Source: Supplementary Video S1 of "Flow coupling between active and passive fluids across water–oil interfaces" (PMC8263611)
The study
The authors confine a cell-free active fluid, made of microtubules bundled by depletion and driven by kinesin motor clusters that use up chemical fuel, in water-in-oil droplets. They study flows in the droplet and in the surrounding oil, using experiments and simulations.

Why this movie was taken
It is the basic view of the active fluid in one droplet, squeezed between a floor and a dome-shaped ceiling into a cylinder-like shape (height 2 mm, radius 1 mm). The dome is meant to hold the droplet in place. The oil is a hydrofluoroether with surfactant. Single greyscale panel: the disc is the droplet, and the dark surround is labelled "Oil". The caption does not name the imaging channel; the grey signal is probably fluorescently labelled microtubules (Alexa 647 in the methods), but this is not certain. The printed clock (hour:minute:second) runs from 00:00:00 to 00:15:00. Scale bar 500 µm.

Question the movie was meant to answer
How does the material inside the droplet move over time, is there any large-scale pattern to that motion, and do the droplet's outline and position change?

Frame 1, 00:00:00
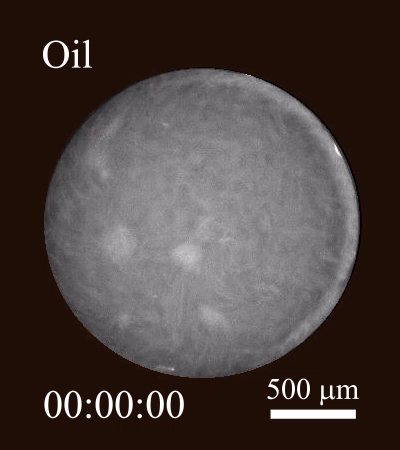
The droplet holds a stripped-down cytoskeleton with no cells: microtubules, a depleting polymer that packs them into bundles, and clusters of kinesin that bridge neighbouring filaments. As known from other work on this material, each cluster burns ATP and walks toward microtubule plus ends, so filaments of opposite polarity slide apart and bundles extend, bend and buckle (PMC9730755). They drag water with them and stir the fluid without any external pump. The surfactant-coated oil interface confines this network, and in other confined active fluids such boundaries can organise chaotic stirring into circulation. The movie tests whether that happens here and whether the internal stresses move or deform the droplet.

At the start, the network already fills the droplet: assuming the signal is labelled microtubules, fine wispy streaks run in varied directions, with one patch of nearly parallel strands, and no single alignment dominates. Several diffuse dense patches, roughly 100–200 µm across, are probably microtubule-rich aggregates and should serve as natural flow tracers. The brighter band along one side of the rim may be material gathered at the interface, or an optical effect of the curved edge. The near-circular outline is expected if interfacial tension outweighs active stress, but the oil has been replaced by a uniform fill cut to a circle, so the interface can be followed only where a thin dark gap separates it from the fill, mainly on the right and upper left. One frame cannot establish flow.

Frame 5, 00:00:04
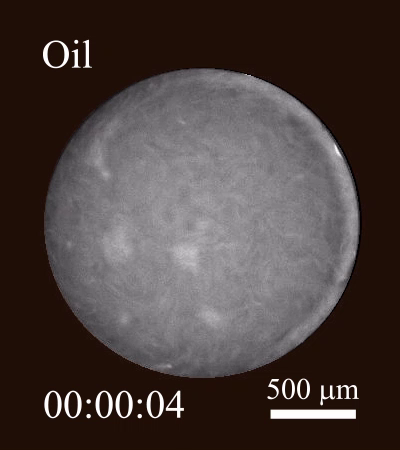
The active network is already circulating as a whole: within 4 s its fine texture drifts clockwise on all four sides of the droplet, at roughly 7–14 µm/s in the outer half. Two specks show the same sense directly. One near the wall travels about 95 µm along the edge, roughly 24 µm/s, in two similar steps, and one near the opposite edge slides at about 6 µm/s. Bundle extension by kinesin clusters, steered by the enclosing wall, would produce this droplet-wide vortex rather than separate local eddies; the difference between the specks probably reflects depth or wall drag.

The nearly parallel strands drift sideways, then fade from view by 4 s while wisps change across the droplet; those bundles probably buckled, broke or left focus.

The large diffuse patches barely shift, so my earlier suggestion that they would be good tracers looks doubtful: they may lie in slower fluid or be stuck to a surface. The droplet's visible margins hold, so the flow is internal so far.

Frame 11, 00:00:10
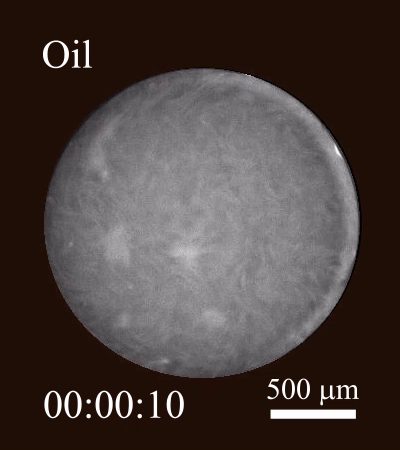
The active network keeps circulating clockwise on every side while its bundles turn over, but the flow is uneven: the texture near the centre drifts more slowly than that farther out. A small speck, probably the faster of the two followed earlier, moves another 120 µm or so clockwise at a near-constant 20 µm/s. The slower speck on the opposite side continues clockwise at 5–6 µm/s but now drifts inward from the wall. A third speck, near the edge between them, hardly moves although the network projected around it does, so it is probably at another depth, held in slow fluid by the wall, or stuck.

Fine strands change pattern within seconds, and a patch of wavy, roughly parallel strands becomes clearer off-centre by 10 s. Kinesin-driven extension and buckling could produce this, though bundles moving through focus could too. The rim band becomes more broken along part of its length, suggesting that it includes network material as well as an optical edge effect.

The diffuse patches stay nearly in place, strengthening the case that they are poor tracers. The visible margins of the droplet hold.

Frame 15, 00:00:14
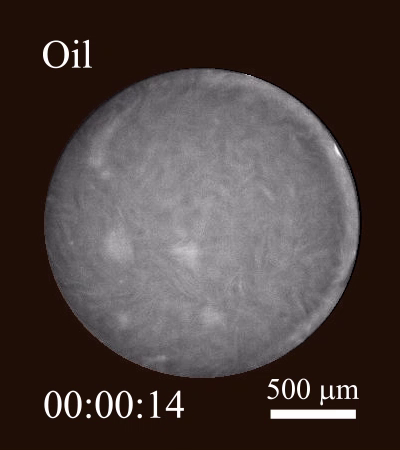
The active network keeps circulating clockwise across the droplet, and a tracer now shows the motion well inside the wall. A faint speck partway between the centre and the wall moves about 60 µm clockwise in 4 s (roughly 15 µm/s). The fast speck continues clockwise at about 20 µm/s, while the slow one opposite still advances at 6–7 µm/s and drifts inward. The third speck stays nearly still while network around it drifts clockwise, so that speck is probably held by a surface or lies at a slower depth rather than marking a gap in the vortex.

Bundles meanwhile reorganise within seconds: the wavy patch changes shape, and a set of oblique, nearly parallel strands appears between two of the diffuse patches. Kinesin sliding, with flow aligning the filaments, probably contributes, though bundles entering focus could look the same.

The central dense patch becomes more wedge-shaped without travelling, suggesting deformable network that is anchored or in slow fluid. The droplet's visible margins hold, so the interface still contains these flows.

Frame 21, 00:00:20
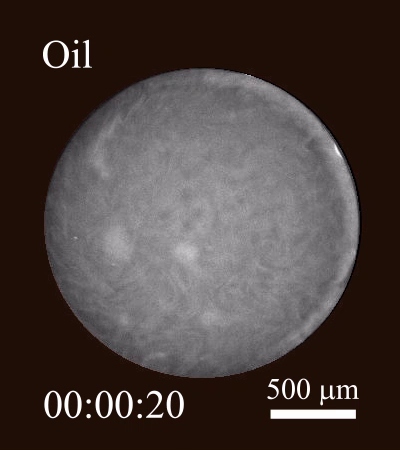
Kinesin-driven circulation persists, now with a steadier interior signal. A faint speck partway between the centre and the wall, probably the one followed earlier, covers roughly 110 µm clockwise in 6 s (about 18 µm/s) in fairly even steps. The slow speck nearer the wall still creeps clockwise and inward at about 6 µm/s. The third speck, still until now, also starts to move, about 35 µm clockwise and slightly inward in 6 s, so it was not permanently stuck and had probably been held in slow fluid near a surface. These neighbours share a direction but differ threefold in speed, which fits drag near the boundary, or a difference in depth, better than a rigidly rotating droplet.

The network keeps remodelling. The oblique parallel strands partly lose their order, a short bundle by the wall bends into an arc, and the central patch rounds up, so its wedge shape was transient. Bending suggests extending bundles buckling against their surroundings, though flow could also curve them. Small darker pockets become clearer near the centre; they may be microtubule-poor gaps or focus changes.

The large patches and the droplet's visible margins hold.

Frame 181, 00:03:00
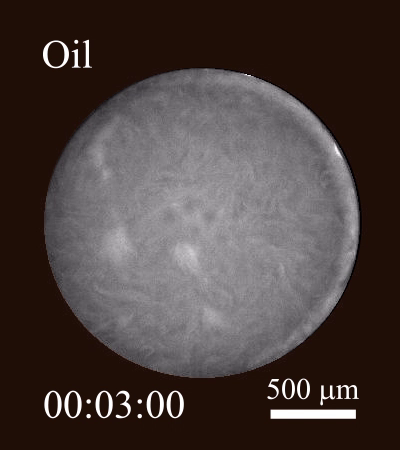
The active network is still flowing clockwise after three minutes, and the circulation has not reversed at any time since 00:20. Its outer ring turns steadily, at about 6–7 µm/s on average, but from about 00:40 the fluid within roughly 400 µm of the centre nearly stops and recovers only slightly by 03:00, so the vortex has become a turning ring around a broad slow core. In the last 20 s, a cluster of specks beside the central patch creeps clockwise at about 7 µm/s for 12 s, and a short streak farther out moves the same way at roughly 18 µm/s. The original specks can no longer be identified.

Bundle order is far less durable. A curved bundle around the specks loses definition within about 10 s, while wavy strands elsewhere fan out and realign. Continued kinesin extension, buckling and re-bundling probably sustain the flow through this turnover.

The large patches have barely moved, so they are probably anchored; the central one only changes shape. The dark pockets remain clustered near the centre, so transient focus changes now seem unlikely; they may be slow-core or fixed features. The droplet's visible margins move by only a few micrometres.

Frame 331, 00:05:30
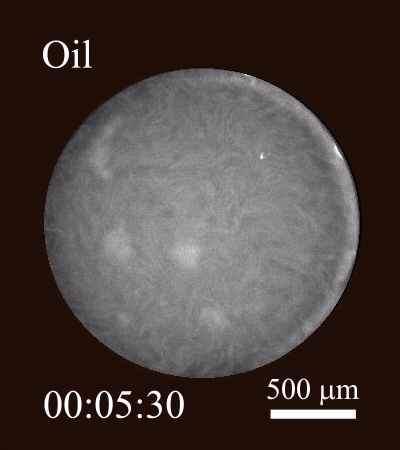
Kinesin-driven circulation keeps its direction through five and a half minutes, but its inner part first quickens and then slows. The outer ring stays near 7 µm/s, while the fluid 200–400 µm from the centre speeds up to about 8 µm/s around 04:00–04:30 and drops to a few micrometres per second or less after 05:00. Since the outer ring does not weaken, a change in how bundles organise the core is likelier than loss of motor activity.

The clearest tracer is a curved strand roughly 100 µm long, in view since about 04:16 on the upper left and carried over the top since then. In the last 20 s it travels about 300 µm clockwise and drifts somewhat outward, slowing from nearly 20 to about 8 µm/s. The strand hooks, then shrinks to a compact, brighter speck. It may be a bundle or fibre tumbling until seen end-on; coiling by active stress is also possible.

Near the wall, an elongated bundle sharpens beside a dense patch and then loses definition within about 10 s, so local order remains short-lived. The dark pockets still lie near the centre, having rearranged at only about 1 µm/s, so they outlast the bundles around them. The large patches stay put, and the upper-left margin has moved outward by only about 5 µm.

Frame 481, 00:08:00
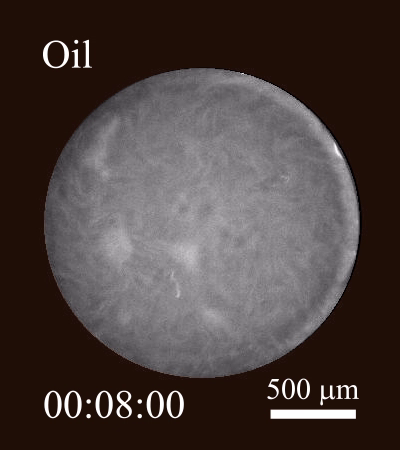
Kinesin-driven flow continues clockwise at eight minutes, and a single fibre traces nearly half the vortex. The strand seen at 05:30 stays recognisable as it swings out toward the wall, folds and unfolds, and passes down the right side and below the centre, about 160° in 150 s. It is the sharp, curved strand, now roughly 120–140 µm long, that passes below the central patch and moves about 230 µm in the last 20 s, or 11 µm/s. Over these seconds it sweeps some 30° around the droplet's centre at a nearly constant radius, about 400 µm, while turning clockwise by about 45°, as a large vortex would carry a suspended fibre. The surrounding network circulates too, its outer ring reaching about 9–10 µm/s around 07:00.

The strand bends but keeps its identity for minutes, whereas wispy bundles nearby lose definition within seconds. It may be an unusually stable bundle or a passive fibre.

Strands line up between the central patch and its neighbour toward the end, probably through active extension and shear. Dark pockets persist near the centre and creep about 1 µm/s, which favours objects or voids suspended in the slow core over fixed features. The large patches stay in place; the upper-left margin has crept outward several micrometres since the start.

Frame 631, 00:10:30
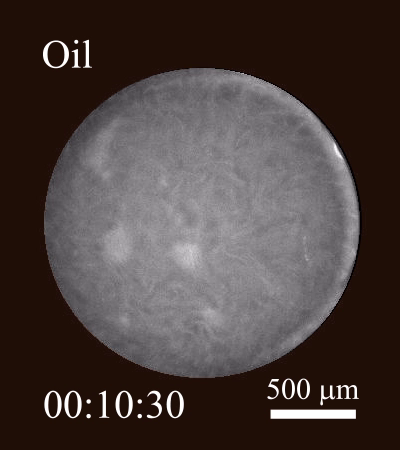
The active network still circulates clockwise at ten and a half minutes, but mainly as an outer ring. Between about 08:20 and 10:20 the fluid within roughly 400 µm of the centre nearly stops again, while the outer ring keeps 7–9 µm/s. On the left side of the droplet, a short strand condenses into a compact speck that is carried clockwise at roughly 20–25 µm/s over the last 12 s. On the opposite side, a hooked strand near the wall turns and changes shape but creeps clockwise at only about 3 µm/s. Network projected around it moves about twice as fast or more, so that strand is probably at a slower depth or held back by the wall.

Bundles briefly connect in view with the fixed patches. By 10:18 a long arc curves away from one patch, beside a lens-shaped swirl, while a faint band links the central patch to the one below it; most of this disperses by 10:28. The lower patch turns and frays without travelling, so patches may be anchored yet pulled by neighbouring bundles or sheared by flow.

Most of the droplet's margin holds, but on the upper left a dark gap at the edge has nearly closed: the network there has advanced about 13 µm since the start, a slow spreading of the droplet or of material toward the interface.

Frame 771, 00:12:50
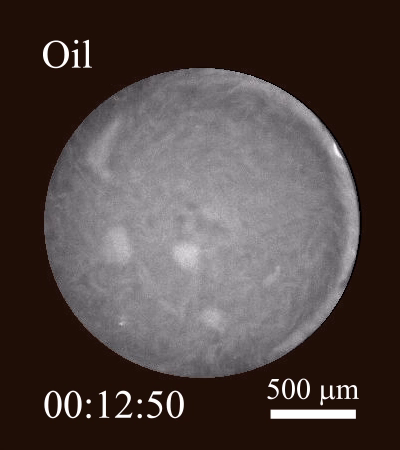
Kinesin-driven clockwise circulation continues on all sides of the droplet, with the inner fluid moving again at roughly 2–6 µm/s after its near stop around nine to ten minutes. In the last 20 s, a tight cluster of specks at the lower left travels about 250 µm clockwise (12 µm/s), while a faint speck in the upper part of the droplet moves clockwise at about 17 µm/s for 14 s before fading. These speeds, and an outer-ring flow near 8–10 µm/s, match or exceed the early ones, so fuel or motor activity does not yet look limiting.

At the lower right, a short curved strand drifts only about 6 µm/s, becoming steeper and shorter as it turns counterclockwise, against the circulation. Shear toward the wall could do this, as could active bending or tilting out of focus.

Bundles above the centre now follow arcs around it more than at 10:30, perhaps aligned by flow. Dark pockets persist near the centre, consistent with a slow core. The lower patch loses a tail and becomes compact without travelling. The upper-left margin has crept outward about 15 µm since the start; the rest of the visible margin holds.

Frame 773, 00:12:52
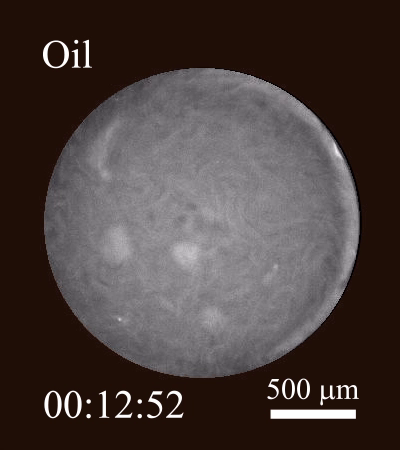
The active network keeps circulating clockwise, with no sign of change over these 2 s. The tight cluster of specks near the lower left wall advances about 25 µm along the boundary, roughly 12-13 µm/s, which matches its average over the previous 20 s. It also condenses to a single bright point, probably because it is tumbling or its parts are overlapping in view.

The short strand at the lower right creeps inward at about 5 µm/s, still slower than the cluster. Its middle fades, leaving a compact bright tip and a diffuse tail. Kinesin-driven stress may be pulling it apart, but tilting out of focus is just as likely.

At the upper left, a broad, diffuse bundle narrows into a sharper arc without travelling, perhaps through re-bundling or a focus change. The lower patch keeps its place; it looks fainter only because the whole image dims by nearly a tenth in this step, so no loss of microtubules is implied. The dark pockets stay near the centre, and the droplet's visible margins hold.

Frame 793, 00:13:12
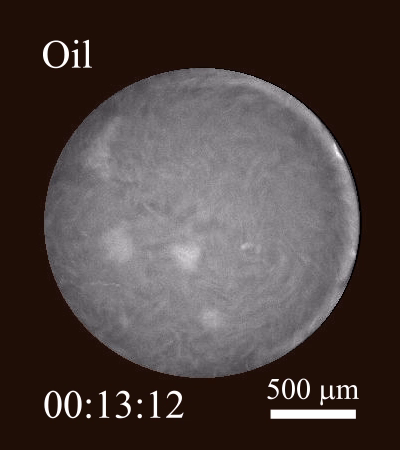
The active network still circulates clockwise around its whole outer ring, but the slow centre of the vortex now lies well to the right. Flow in the network stagnates roughly 300 µm right of the droplet's middle and somewhat below it. The bright point near the lower-left wall opens into a wavy strand within 4 s, then straightens into a thin line over 200 µm long while travelling clockwise at roughly 10–12 µm/s. The earlier "cluster of specks" was therefore probably one folded or end-on fibre, unfurled by flow shear or by kinesin-driven extension.

The lower-right strand moves about 200 µm at a fairly steady 10 µm/s, almost straight toward the droplet's centre rather than around it, and ends as a curled clump. The network around its path drifts the same way, more slowly, and curved strands appear beside it by 13:12, so the displaced vortex is probably drawing it inward.

The upper-left arc spreads into a diffuse patch, so its sharpening was transient. The large patches change shape in place, and the droplet's visible margins hold.

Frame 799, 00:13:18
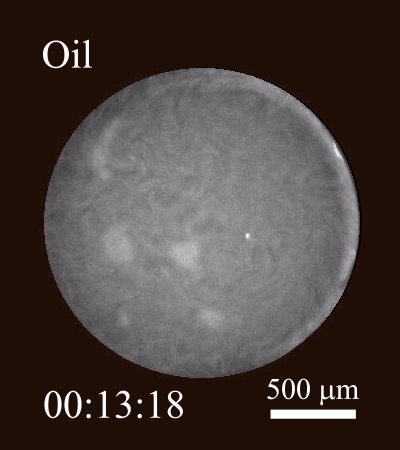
Kinesin-driven flow now carries the inward-moving fibre along a turning path, pointing to an off-centre vortex. The curled clump stops approaching the droplet's centre and rises on the right of it, about 65 µm in 6 s (11 µm/s), as fast as before. Upward motion here is counterclockwise about the droplet's centre, but the turn from inward to upward is clockwise about a point farther toward the right wall. The network agrees: it is nearly stagnant roughly 300 µm right of the middle and turns clockwise around that zone, while the outer ring keeps its clockwise flow on every side. The vortex is therefore still single at droplet scale, with its centre displaced to the right.

The clump's two parts merge into one compact bright point, probably by curling up or turning end-on. Near the left wall, the long fibre still moves clockwise at roughly 12 µm/s, but breaks into faint dots and nearly vanishes, probably by leaving focus, although fragmentation is possible.

Bundles hook away from the upper-left patch as it narrows again. The large patches and the visible margins hold.

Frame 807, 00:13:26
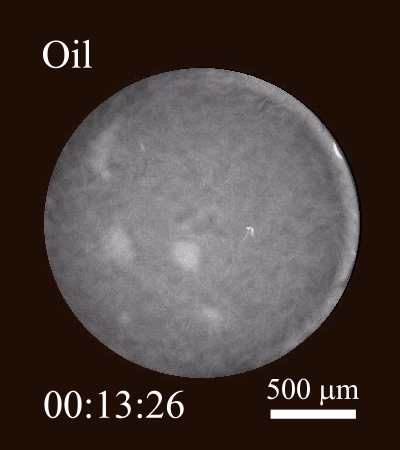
Kinesin-driven flow stays clockwise all around the outer ring but nearly stalls around the bright clump right of centre. The clump rises only about 35 µm in 8 s, slowing from roughly 7 to 2–3 µm/s. The network around it is equally slow, no more than about 3 µm/s, so the clump has probably entered the displaced slow core of the vortex, although a different depth could add to the effect. As it slows, it opens into a hook with a trailing strand, so it was a folded or end-on fibre; local stretching, active extension or tumbling could unfold it.

The left-wall fibre reappears as a thin line beside the left patch, moving clockwise at about 15 µm/s before fading again, which favours focus loss over fragmentation. A short strand emerges near the upper-left patch and also moves clockwise at roughly 12–14 µm/s.

The hooked bundles there disperse, and the central patch becomes rounder in place. The droplet's visible margins hold.

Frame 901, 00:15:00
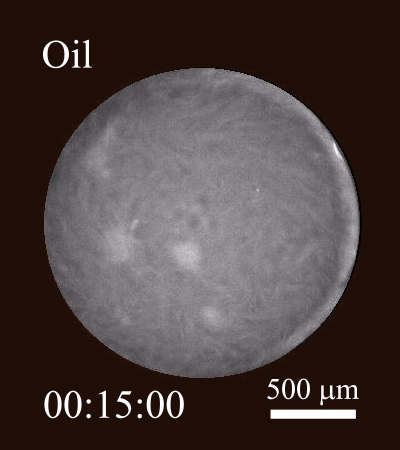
At fifteen minutes the kinesin-driven network still circulates clockwise on every side, and its slow centre has moved back toward the middle of the droplet. The hooked fibre shows the recovery. It drifts over the top of a small clockwise turn, sinks again by about 13:40, and then rejoins the main stream, passing below the central patch at about 20 µm/s and reaching the lower left by 14:12. The inward, upward excursion around 13:12–13:26 was therefore a passage through a temporarily displaced vortex core, not a reversal of the circulation. At the upper right, a compact speck travels about 210 µm clockwise in 12 s (roughly 17 µm/s), and a second, about 400 µm from the droplet's centre, then moves the same way at some 13 µm/s for 4 s.

Wispy bundles above and right of the centre follow broad arcs around it, consistent with alignment by the circulation. The left fixed patch loses a tail by 14:48 and later shows a strand on another side, while strands fanning from the lower one toward the wall disperse; whether these join the patches or only overlap them is unclear.

Outer-ring flow, 7–9 µm/s, is no slower than at the start, so fuel shows no obvious depletion. The droplet ends in place, with its upper-left margin about 15 µm farther out than at the start.

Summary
The droplet holds a cell-free cytoskeleton. As known from other work, kinesin clusters burn ATP and slide depletion-bundled microtubules apart, so bundles extend and buckle (PMC9730755), stirring the water around them. Here the network already circulates within 4 s, and its texture drifts clockwise around the outer half of the droplet throughout the 15 min. Flow averages about 8 µm/s at 560–750 µm from the centre, 6 µm/s at 380–560 µm and 3 µm/s at 200–380 µm, with almost none in the core, so this is not rigid rotation. Bright fibres and specks mostly move at 10–25 µm/s. The inner flow waxes and wanes: it nearly stops around 00:40–02:30 and 08:20–10:20 and quickens around 04:00–04:30. Around 13:00–13:30 the slow centre shifts roughly 300 µm to the right; a fibre drawn into it stalls, turns back and rejoins the clockwise stream by 14:12. Local bundle order lasts only seconds. Dense patches change shape but stay put. The outer flow does not decline, so the fuel was probably not exhausted.

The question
Mostly answered. The material moves as one droplet-wide clockwise vortex with a slow core that widens, narrows and wanders, and no droplet-scale reversal was found in any 20-s window. The image projects through depth, so flow along the droplet's height is unknown, and the core position is uncertain by 100 µm or more. In the study's companion tracer movie, coherent circulation appears with a thick oil layer (counterclockwise there) and almost vanishes with a thin one, so coupling to the oil matters and handedness is probably not fixed. The droplet does not visibly travel. On the right its margin shifts by 5 µm or less, but on the upper left it creeps outward about 15 µm, mostly between 02:30 and 10:00. A uniform fill replaces the oil and trims the image, so larger changes there, and all flow in the oil, cannot be seen.

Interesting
Dense patches stay in place for 15 min while fluid passes them, changing shape and appearing to gain and lose strands (10:30, 15:00). They may be network stuck to the floor or dome, which could also pin the droplet. Staying put is clear; adhesion is a guess. Confocal depth scans and photobleaching would show where they sit and whether they exchange material.

Some bright fibres keep their identity for minutes while wispy bundles dissolve in seconds. One, seen at 05:30, is carried about 160° around the droplet by 08:00; another unfolds to over 200 µm (12:52–13:12). They may be unusually stable bundles or passive contaminants; I am unsure which. Two-colour labelling would identify them, and passive fibres added to the fluid would show whether flow alone folds them.

Small dark pockets lie near the centre throughout the movie, some apparently for minutes, and creep only about 1 µm/s. Outlasting the bundles around them argues against brief gaps in the network; they may be unlabelled inclusions, such as tiny oil droplets, held in the slow core, or an optical feature. Tracer beads imaged with labelled microtubules at several depths, in droplets with and without ATP, would test this.

